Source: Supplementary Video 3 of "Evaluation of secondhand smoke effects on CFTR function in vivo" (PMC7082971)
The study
The authors expose wild-type (CFTR+/+) A/J mice to sidestream cigarette smoke or room air through a nose-only system for about 5 weeks (some legends say 6), with or without the antioxidant N-acetylcysteine in the drinking water. They then test the CFTR anion channel, the liquid on the airway surface and mucus transport.

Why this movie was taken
It is the representative video for the smoke group without N-acetylcysteine; the other three videos show air, air + N-acetylcysteine and smoke + N-acetylcysteine. It shows a freshly excised trachea imaged by micro optical coherence tomography (µOCT), scanned lengthwise along the ventral surface. No dye, fluorescent marker or added particles are used: grey level is reflected light. The authors use such images to measure airway surface liquid and periciliary liquid depths, and track naturally occurring mucus particles over frames. Single panel, no labels in the frames; frame interval, scale and flow direction are not stated.

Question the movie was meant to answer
What do the airway surface and the material on it look like in a smoke-exposed mouse, and does anything move along the surface, and how fast?

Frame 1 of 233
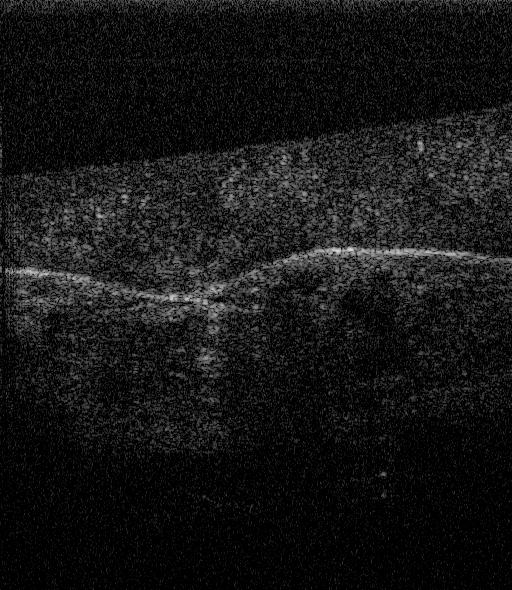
The tissue is the lining of a mouse trachea seen in section from the luminal side. In a healthy airway, ciliated cells beat within a thin periciliary liquid and sweep the overlying mucus toward the larynx, while secretory cells supply mucins. CFTR in the epithelium lets chloride and bicarbonate out, and water follows. This keeps the surface hydrated and helps mucins unfold. Other studies show that smoke impairs CFTR, so the movie probes whether a smoke-exposed airway still moves its surface material.

The continuous, strongly reflecting line is probably the fibrous layer under the epithelium, as in other OCT work on mouse trachea (PMC9529266), and not the mucosal surface itself. In the air-exposed companion movie the epithelium is a separate, bumpy-topped band above such a line. Here that band is veiled by a cloudy layer of liquid or mucus carrying reflective specks, perhaps mucin clumps, shed cells or debris. The sloping upper edge is probably the liquid's free surface. Beneath the line, weakly scattering patches under the hump may be cartilage.

The liquid is far too deep to be periciliary liquid alone, and pooling during dissection could contribute, so its depth cannot be called a smoke effect. One frame cannot show transport; the specks are the tracers to follow.

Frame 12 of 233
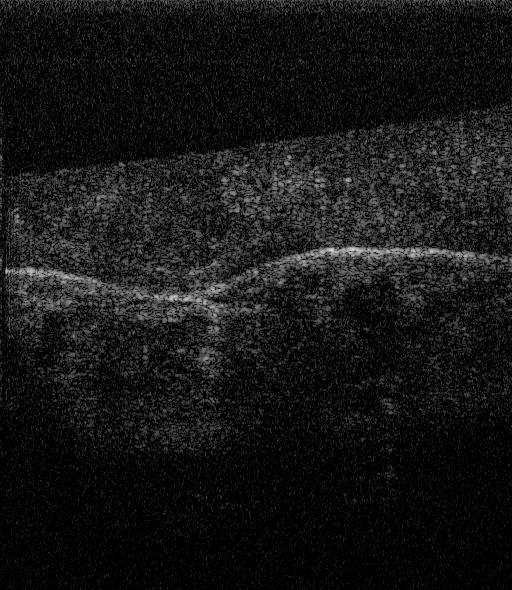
The liquid over the epithelium is already moving, slowly and in loops. Above the rising slope, specks on the side of the broad reflective patch facing the dip rise away from the tissue, those along its top drift past the crest, and those on its far side sink. The patch is therefore a slowly turning eddy full of scatterers. The distinct speck high above the hump also creeps onward, but by less than its own width in eleven frames, which is why it looks parked when frames are compared one by one.

The subepithelial line and the tissue beneath the foot of the slope hold still, so the drift belongs to the liquid. Just above the epithelium beyond the crest, material moves the opposite way, back toward the dip, at a faster pace.

Faster flow next to the epithelium with a return flow above is what beating cilia would produce under a deep, confined pool. Cilia are the probable driver, although drying at the free surface could also stir liquid. With no frame interval or scale, the speed stays relative.

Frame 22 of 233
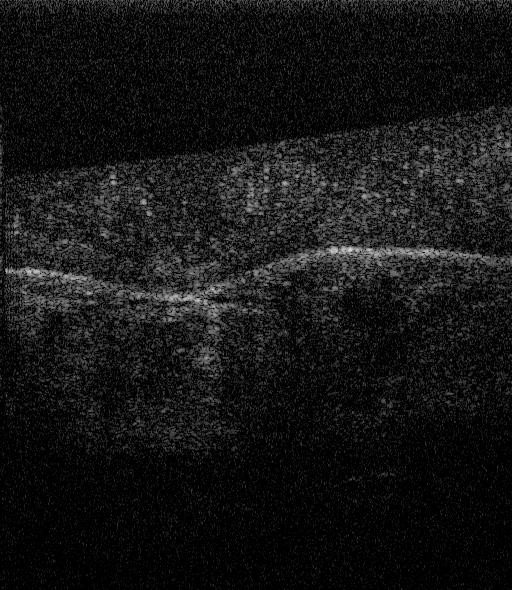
The eddy above the rising slope keeps turning, and individual specks now show two of its limbs. One speck low on the side facing the dip rises, while another on the far side sinks, each by about its own width over frames 12 to 22. Over the descent into the dip, the upper liquid drifts toward the hump, covering about 1% of the scan length in ten frames. This is a second stream, moving in the same direction as the top of the eddy.

Specks still brighten and fade without crossing the field. Part of that turnover is probably particles circling into or out of the thin scan plane, since real flow in this liquid is three-dimensional. Plane drift is a weaker explanation, because the speckle pattern of the tissue under the foot of the slope persists unchanged.

The broad patch stays over the same stretch of wall while its contents circulate. An eddy traps material in place while keeping it moving, so a stationary outline does not mean stalled cilia. Whether any mucus is carried out along the airway is not shown.

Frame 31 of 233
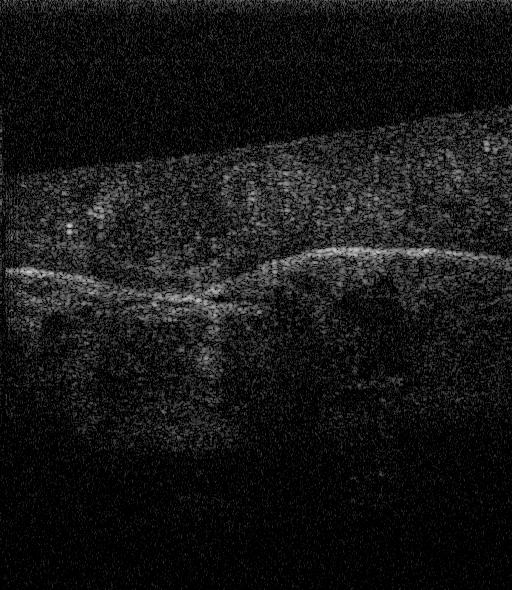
The liquid keeps circulating, and the part over the dip now shows its own loop. Specks high above the descent into the dip drift toward the hump, and one closer to the foot of the slope sinks toward the epithelium, so this side too behaves like an eddy turning the same way as the one over the slope. The loose group that reads as an oblique band by frame 31 sits inside this moving liquid, so the band is probably a passing arrangement of particles and not a fixed strand.

Near the free surface over the hump, a faint speck advances past the crest by slightly less than its own width in nine frames. The clumps in the broad patch seem to keep their places because the flow takes roughly ten frames to move them one speck width.

Two neighbouring eddies with the same sense of rotation fit a driver at the epithelium pushing fluid toward the dip, with the upper liquid returning. That would mean cilia still beat here, but the inference rests on flow alone, and mucus hydration and CFTR function are not reported by it.

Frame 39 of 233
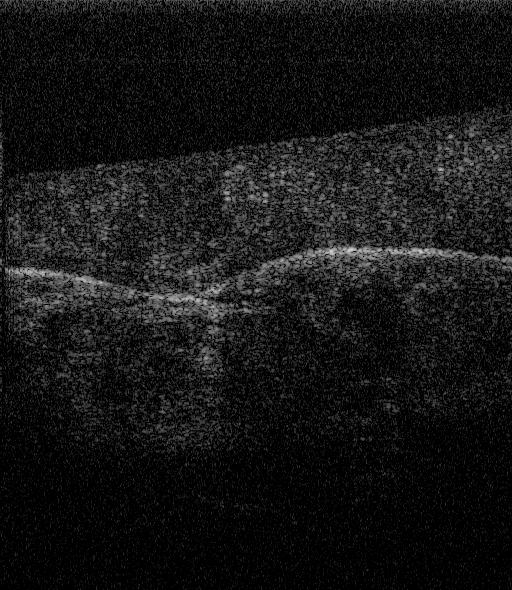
Fluid close to the epithelium beyond the crest moves back toward the dip, at about 0.2% of the scan length per frame. This is two to three times faster than the drift higher in the liquid, and opposite to it. Motion strongest next to the cells points to the epithelium, probably its cilia, as the driver, with the upper liquid carrying the return flow.

The broad patch above the slope remains in place as a whole. Its edge facing the dip is the eddy's rising limb: specks there climb away from the tissue during this interval, so the edge marks moving liquid. A darker, particle-poor gap separates it from the liquid over the descent into the dip.

Above the dip, the oblique band loosens and dims from about frame 32, and the bright speck nearer the tissue is lost almost at once. Particles carried through the scan plane would do this, though reorientation is possible. Circulating specks show that the liquid is mobile enough to be stirred; they do not show whether a gel-like mucus layer is cleared.

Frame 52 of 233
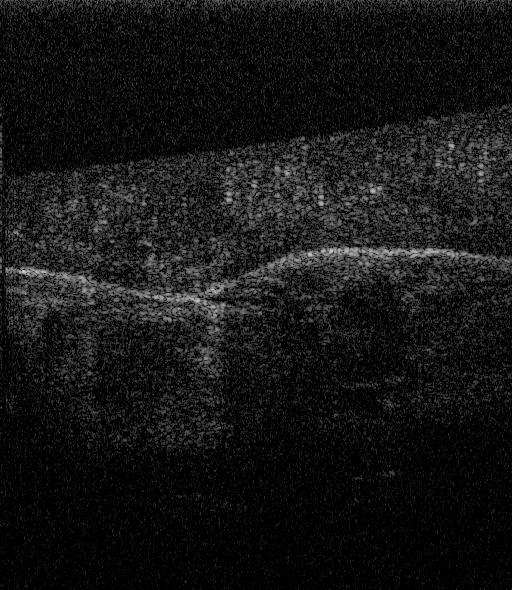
The eddy above the slope carries its tracers onward, visibly once a bright one is followed. A speck high in the eddy moves steadily toward the crest between frames 39 and 52 by about one speck width, and specks at the edge facing the dip climb. That edge is straight in single frames but it is the rising side of the loop, so illumination alone does not hold it there.

A second speck nearer the crest and deeper in the liquid brightens by frame 52 on the sinking side of the loop. The two do not move off together because opposite limbs of an eddy move in different directions; unequal motion is therefore no sign that the liquid is still.

Far beyond the crest, specks also climb, which suggests a third loop. Scatterers could be mucin clumps, shed cells or debris; nothing here identifies them. The liquid is being stirred over a quiet wall, probably by cilia. The wall and its reflections keep their positions, and no particle is yet seen to travel the length of the airway.

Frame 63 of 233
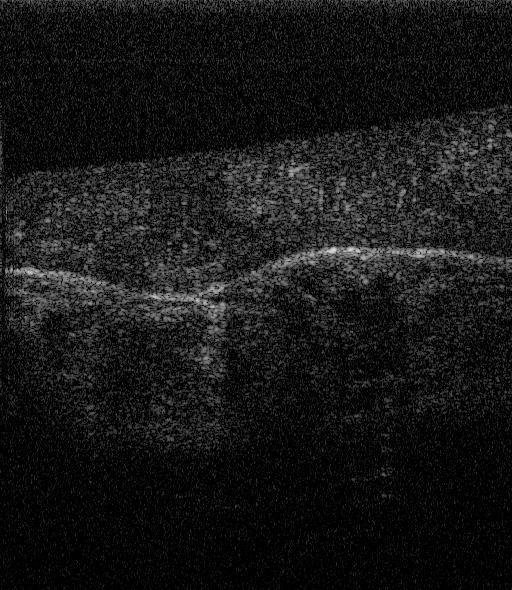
The long-lived speck high above the rising slope gives the clearest reading of the flow. Followed from frame 48 to frame 63, it has advanced toward the crest by a little more than its own width, about 1% of the scan length, at the same pace as the rest of the eddy's upper limb. It is being carried, slowly, and it dims and recovers on the way.

On the crest side of the same eddy, a speck sinks toward the epithelium over frames 52 to 63. Lower down beyond the crest, fluid near the cells continues to run back toward the dip. Top, sinking side and near-surface flow together describe a closed circulation, so most particles here are being recycled above the same patch of epithelium.

Depth-elongated streaks come and go near the crest and beyond it, without a continuous path, and a cluster above the dip brightens and fades. With real circulation present, particles crossing the thin plane are an ordinary explanation. The thin reflection below the foot of the slope flickers while tissue around it holds its pattern, so cloudy liquid passing overhead may be altering the light that reaches it.

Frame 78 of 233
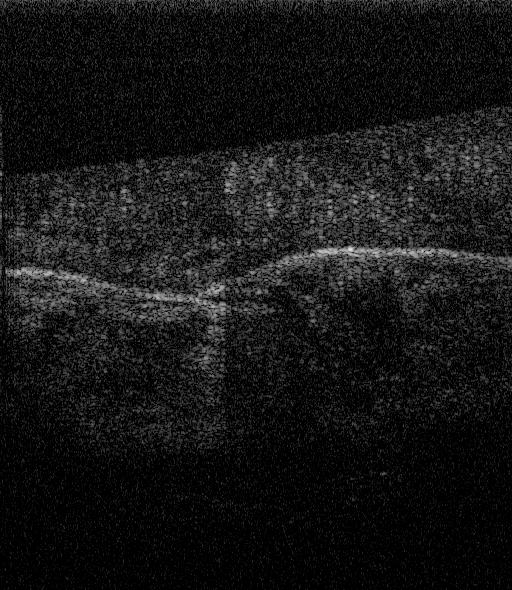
The circulation continues with one tracer handing over to another. The speck that had been drifting toward the crest fades by frame 71, while a different one near the edge facing the dip begins a slow arc up and over the top of the eddy. Lower in the patch, the clump that is distinct from about frame 73 lies deeper in the loop, where short steps are hard to see, so its apparent rest is weak evidence of still liquid.

Far beyond the crest, specks climb and then drift onward near the free surface, repeating the same sense of turning. Above the dip, a depth-elongated cluster is bright at frame 68 and dims by 73, and specks at 75 and 78 lie slightly nearer the slope. That displacement agrees with the direction of the upper flow there, although no single speck links them.

Between the two nearer eddies, one speck stays fixed over the dip. It probably sits where the streams meet and flow is nearly stagnant. The thin reflection below the foot is back by frame 73; its return, with the neighbouring tissue pattern unchanged, suggests varying light through the liquid more than tissue movement.

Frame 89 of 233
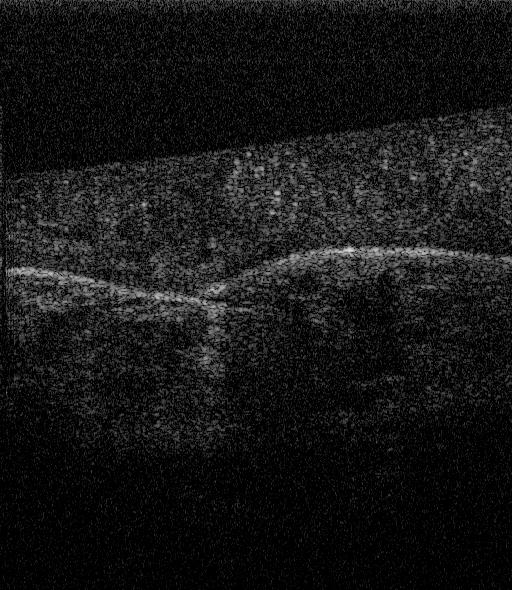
All three regions of the liquid turn the same way in this interval. Above the slope, specks near the top of the eddy move toward the crest while one on its dip-facing side climbs; over the dip, the upper liquid drifts toward the hump by more than 1% of the scan length in ten frames; far beyond the crest, specks near the free surface move onward. Each speck shifts by only about its own width, which explains why groups appear to hold position and then fade.

Beyond the crest, the mid-layer set seen from frame 78 to about 83 is gone by 85 and others brighten higher up. Fluid there runs back toward the dip near the cells and rises farther out, so changing membership is expected.

The sustained pattern argues against random jostling, which would leave no common direction. It also argues against mucus set firmly as one slab, which could not turn in separate loops. Loose or watery surface liquid stirred from below fits better. A stirred pool can still clear poorly, since material in closed loops returns to where it began.

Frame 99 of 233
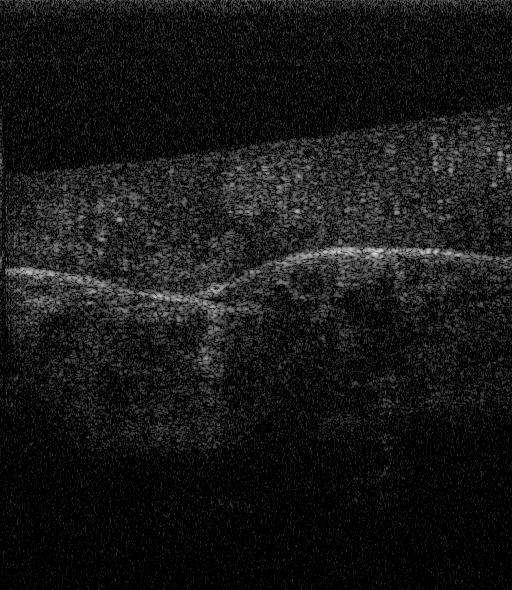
The clearest carriage is now over the dip. One speck in the upper liquid there moves steadily toward the hump through frames 89 to 99, by more than 1% of the scan length, and another nearer the foot of the slope sinks as it goes. Together they trace the top and descending side of the dip-side eddy.

Beyond the crest, the depth-elongated column near the free surface also edges onward; what looks like a trace of sideways shift is in the same direction as the rest of the upper liquid. Close to the epithelium in that region the fluid runs the other way, toward the dip, and faster. The bright speck above the slope edges toward the tissue by about frame 92 and fades by 94, too briefly to be read as settling.

Opposite motion at two heights is the expected signature of a pool driven from its floor: cilia would push the bottom, and the confined liquid above would return. The line under the epithelium holds still throughout. The movie does not show which direction leads to the larynx, so the near-surface stream cannot be called correctly directed clearance.

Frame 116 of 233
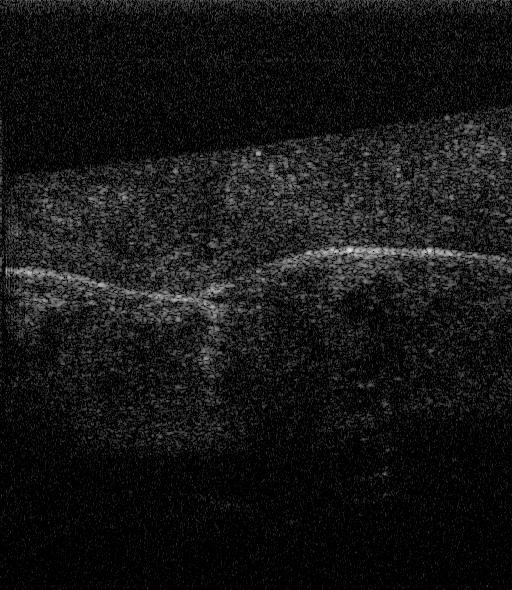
The eddies keep turning past a wall that does not slide. A bright point on the subepithelial line beyond the crest stays in place from frame 99 to 116, while specks above move relative to it: one in the hump eddy travels toward the crest by about 1.5% of the scan length, one on its far side sinks, and one far beyond the crest climbs and moves onward. The tissue reference therefore confirms transport in the liquid, slow and looping.

Beyond the crest, the column near the free surface breaks up by frame 110. Its repeated bright dots in depth may be echoes of one scatterer, so it is not safely a mucus strand.

Partway up the slope, the line weakens by about a tenth at frames 113 and 116, and the thin reflection below its foot becomes less distinct. The tissue pattern under the foot stays fixed, which speaks against epithelial loss or a shift of the whole plane. Changing light loss in the cloudy liquid overhead is the likelier cause. Cilia themselves are not resolved here.

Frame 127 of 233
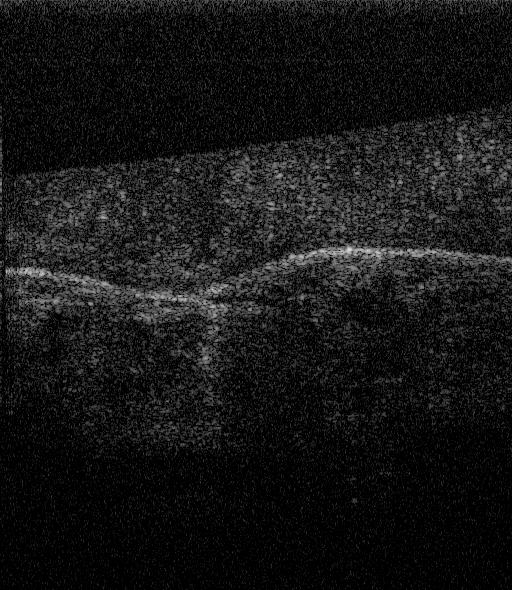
Tracers on both sides of the slope move in the directions expected of neighbouring eddies. Over the dip, specks near the foot of the slope sink; on the crest side of the hump eddy another sinks while crossing outward; far beyond the crest a speck near the free surface moves onward and slightly away from the tissue. Each step is about a speck's width or less in eleven frames. The columns beyond the crest whose separation looks unchanged are probably riding at similar heights, where both would be carried at nearly the same pace.

The subepithelial line on the slope is brighter again at frame 118, dips briefly at 119 and recovers, so its weakening is a flicker. The tissue pattern under the foot does not shift, so moving scatterers overhead remain a better explanation than tissue tilt.

The liquid is thus neither held rigidly nor at rest. It circulates at a steady pace, which points to a continuing driver, most simply the ciliated epithelium. How much smoke exposure has slowed that driver cannot be judged within one movie.

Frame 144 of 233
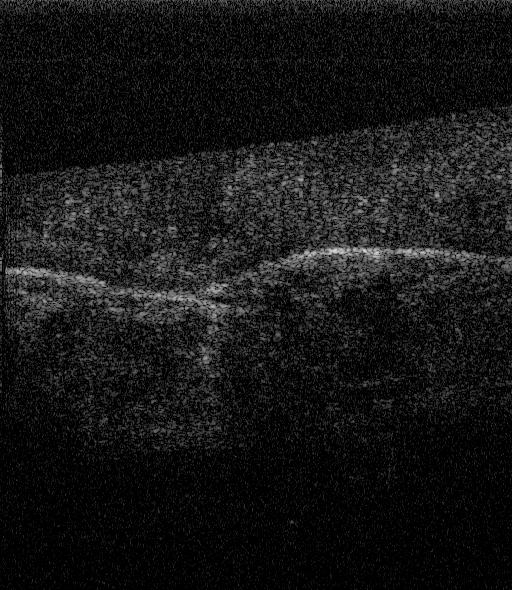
The circulation is well mapped by this longer interval. In the eddy over the slope, a speck on the dip-facing side climbs by nearly two speck widths, one along the top drifts toward the crest, and one on the far side sinks. Beyond the crest, a speck nearer the epithelium moves the other way, back toward the dip. These are four parts of one driven flow.

Farther out, the narrow column keeps roughly its place along the airway because it stands on the rising limb of the far eddy, where motion is away from the tissue and not along it. A bright dot that appears lower in the column by frame 139 then climbs, so it is not settling. Above the dip, a cluster brightens by 141 and dims by 144, and two specks between the eddies remain fixed, probably in stagnant liquid or on the epithelial surface.

The subepithelial line varies in brightness on the slope without moving. The liquid is stirred while the wall is quiet, and tethering of the whole layer by thick mucus is not supported, though a thin sticky film beneath could be hidden.

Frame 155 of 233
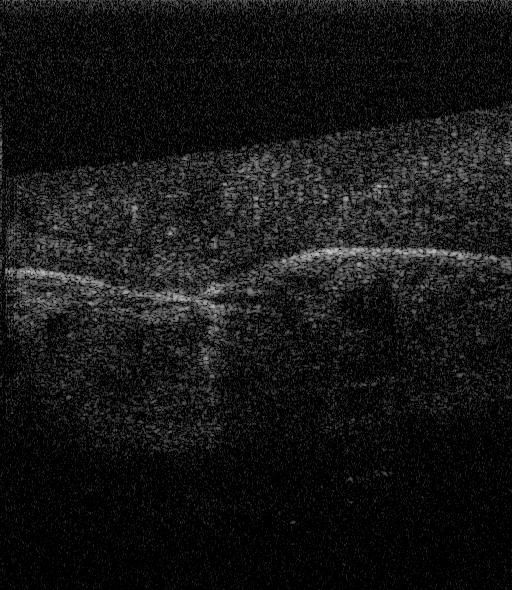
The far eddy lifts its tracer away from the tissue. The column's bright dot beyond the crest rises slightly between frames 144 and 149 before it is lost, and another speck nearby climbs without moving along the airway, as expected on the rising side of a loop. The eddy above the slope continues too, with specks along its top drifting toward the crest and one over the dip moving toward the slope as it sinks.

Nearer the crest, a small cluster brightens by about frame 153 and, with its neighbours, forms a loose oblique row. It lies between the sinking side of the hump eddy and the stream running back toward the dip, where flow stretches and regroups particles, so a passing alignment is a likelier reading than a mucus strand.

The line under the epithelium is dimmer again on the slope at frame 155, without any shift of the tissue pattern under the foot. The slow circulation and its direction are unchanged, which means the driver has stayed steady; nothing shown separates normal from smoke-slowed ciliary work.

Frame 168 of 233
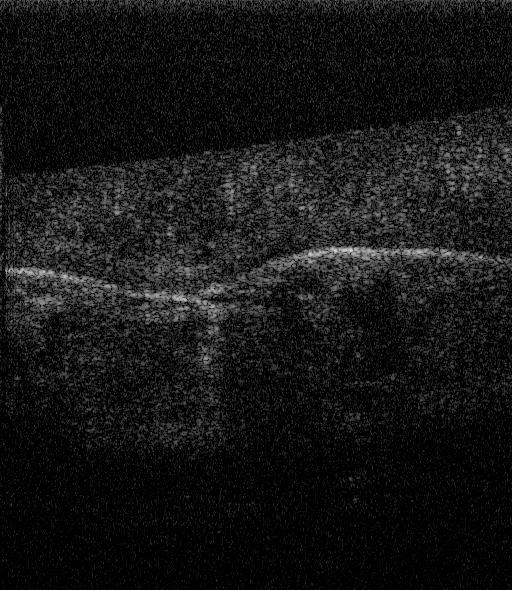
Moving and stagnant liquid can now be told apart. A small speck low over the dip keeps its place from about frame 157 to 168, in the gap between the two nearer eddies. Around it the liquid moves: over the dip the upper specks drift toward the hump, those high in the slope eddy drift toward the crest, and those far beyond the crest advance near the free surface, each by nearly a speck width. The fixed speck is probably where the streams meet, or attached to the epithelium; it does not stand for the whole layer.

The oblique row near the crest is gone by frame 157, which fits particles briefly aligned by the flow better than a cohesive strand.

The upper edge stays straight and sloping. A tilted free surface would send its mirror-like reflection away from the detector, so a missing bright line does not exclude it, and in a companion movie such an edge curves as a meniscus onto tissue. The liquid above the epithelium is therefore a pool, probably including liquid left by preparation, and its depth should not be read as a measure of CFTR-driven hydration.

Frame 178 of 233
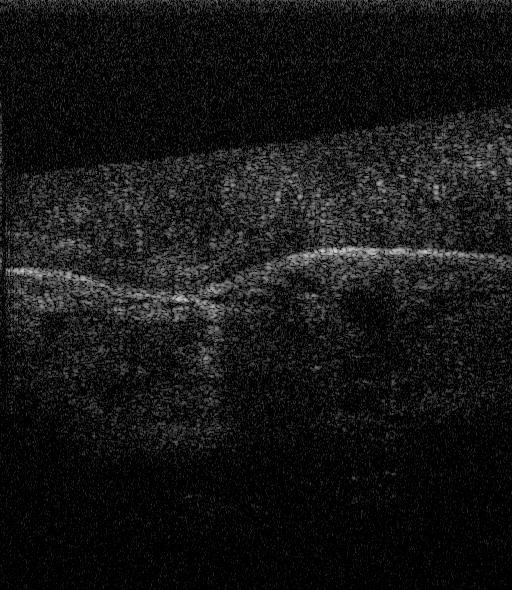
The eddy above the slope turns around a nearly still centre. The oblique pair of specks that stays recognisable from frame 168 to 176 lies near that centre, where liquid rotates with little travel, so its steadiness says nothing about mucin holding it. Away from the centre the motion is plain: specks on the dip-facing side climb by more than a speck width in ten frames, those near the top drift toward the crest, and far beyond the crest another climbs.

Beyond the crest, two specks keep their separation over frames 175 to 178, too short a time for this slow flow to show. A bright speck above the dip at frame 176 is isolated to that frame and is not an arriving particle.

Deep beneath the hump, a point appears around frames 170 to 173 and is lost by 175; reflections there are faint and lie under the moving, cloudy liquid, so it may be an echo or a brief change in light reaching the tissue. The tissue pattern under the foot remains fixed. Steady turning suggests the epithelium keeps driving the liquid, but cilia are not resolved individually.

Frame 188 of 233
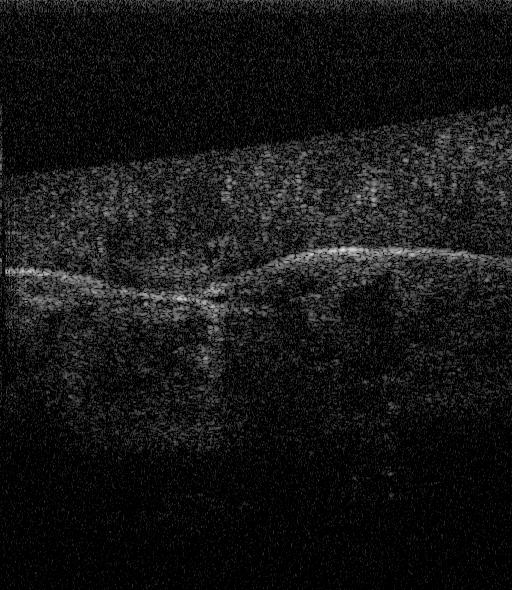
The slope eddy's sinking side accounts for the speck column that seems to hold station. From frame 178 to 188 a speck there moves mostly toward the epithelium, with almost no travel along the airway, while over the dip the upper liquid drifts toward the slope and, far beyond the crest, a speck near the free surface advances and rises. Movement along the depth of the liquid looks like standing still if only position along the wall is checked.

Beyond the crest, the nearer of two specks is lost by frame 180 as another stands out closer to the crest. The shift is in the direction of the near-epithelium stream, back toward the dip, but the two need not be the same particle. A new cluster brightens between those sites by 186 to 188.

Both pairs of specks that had looked tied together have now come apart, as expected in liquid that shears. That favours a loose, mobile suspension over a cohesive mucus sheet at this height. Mucus lying directly on the cilia could behave differently and is not separately visible.

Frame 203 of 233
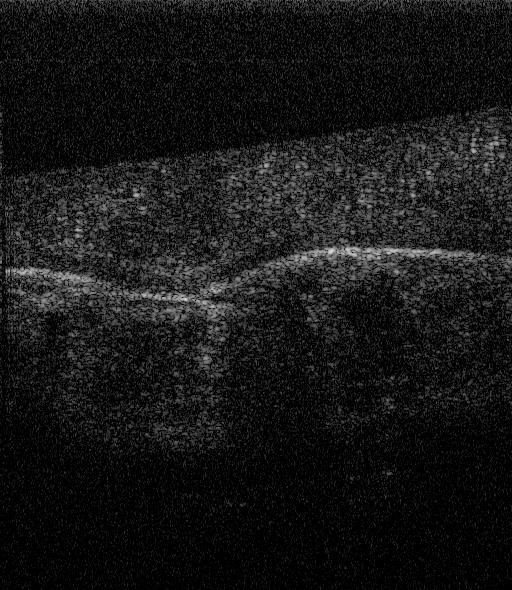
Over fifteen frames the upper liquid's drift becomes obvious. A speck along the top of the slope eddy moves toward the crest by more than 1% of the scan length, one at its dip-facing edge follows the bend from climbing to drifting, and one over the dip moves toward the slope while sinking. A shift of about a speck's width is small, but it repeats in the same direction for many specks, so it is carriage and not jitter.

Far beyond the crest, scatterers brighten near the free surface from frame 198 to 203 and those that can be followed advance onward. The cluster beyond the crest disperses by 191, in a zone where opposed streams pass each other. A speck above the dip, distinct by 198, stays close to one position through 203 amid moving neighbours.

The wall does not slide. The liquid is thus being mixed above the epithelium at a steady rate, probably by cilia. Mixing in closed loops is not the same as clearance, because particles can remain above the same cells, and the movie does not show material leaving along the airway.

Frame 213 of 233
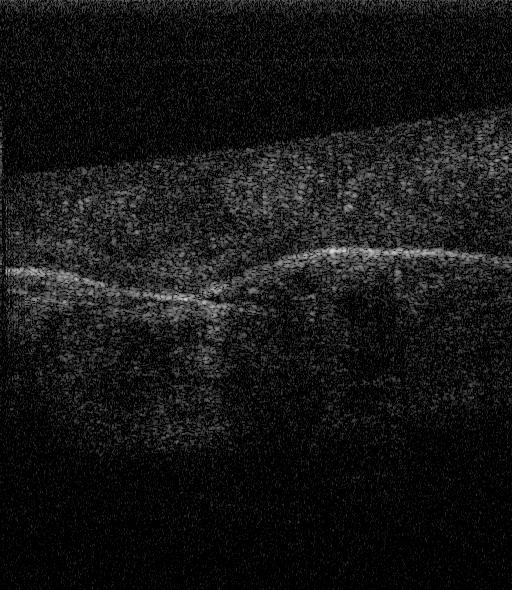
The circulation continues, most clearly over the dip and along the top of the slope eddy. In frames 203 to 213 a speck over the dip advances toward the slope by about 1% of the scan length, and specks high in the slope eddy drift toward the crest by slightly less.

Beyond the crest, specks stand out at 205, 208, 211 and 213 in positions that alternate. This is where upper liquid moving onward lies above the stream running back toward the dip, and rising liquid borders it, so no single direction should be expected. One speck between the opposed streams stays put. The stream near the epithelium itself still runs toward the dip, though its reading is noisier here.

Above the dip, the speck from frame 203 dims in place after about 206, and the group near the free surface far beyond the crest becomes diffuse. Just beneath the subepithelial line beyond the crest a point stays fixed, as wall should. The liquid moves over a stable tissue surface; hydration and mucus thickness remain unreported.

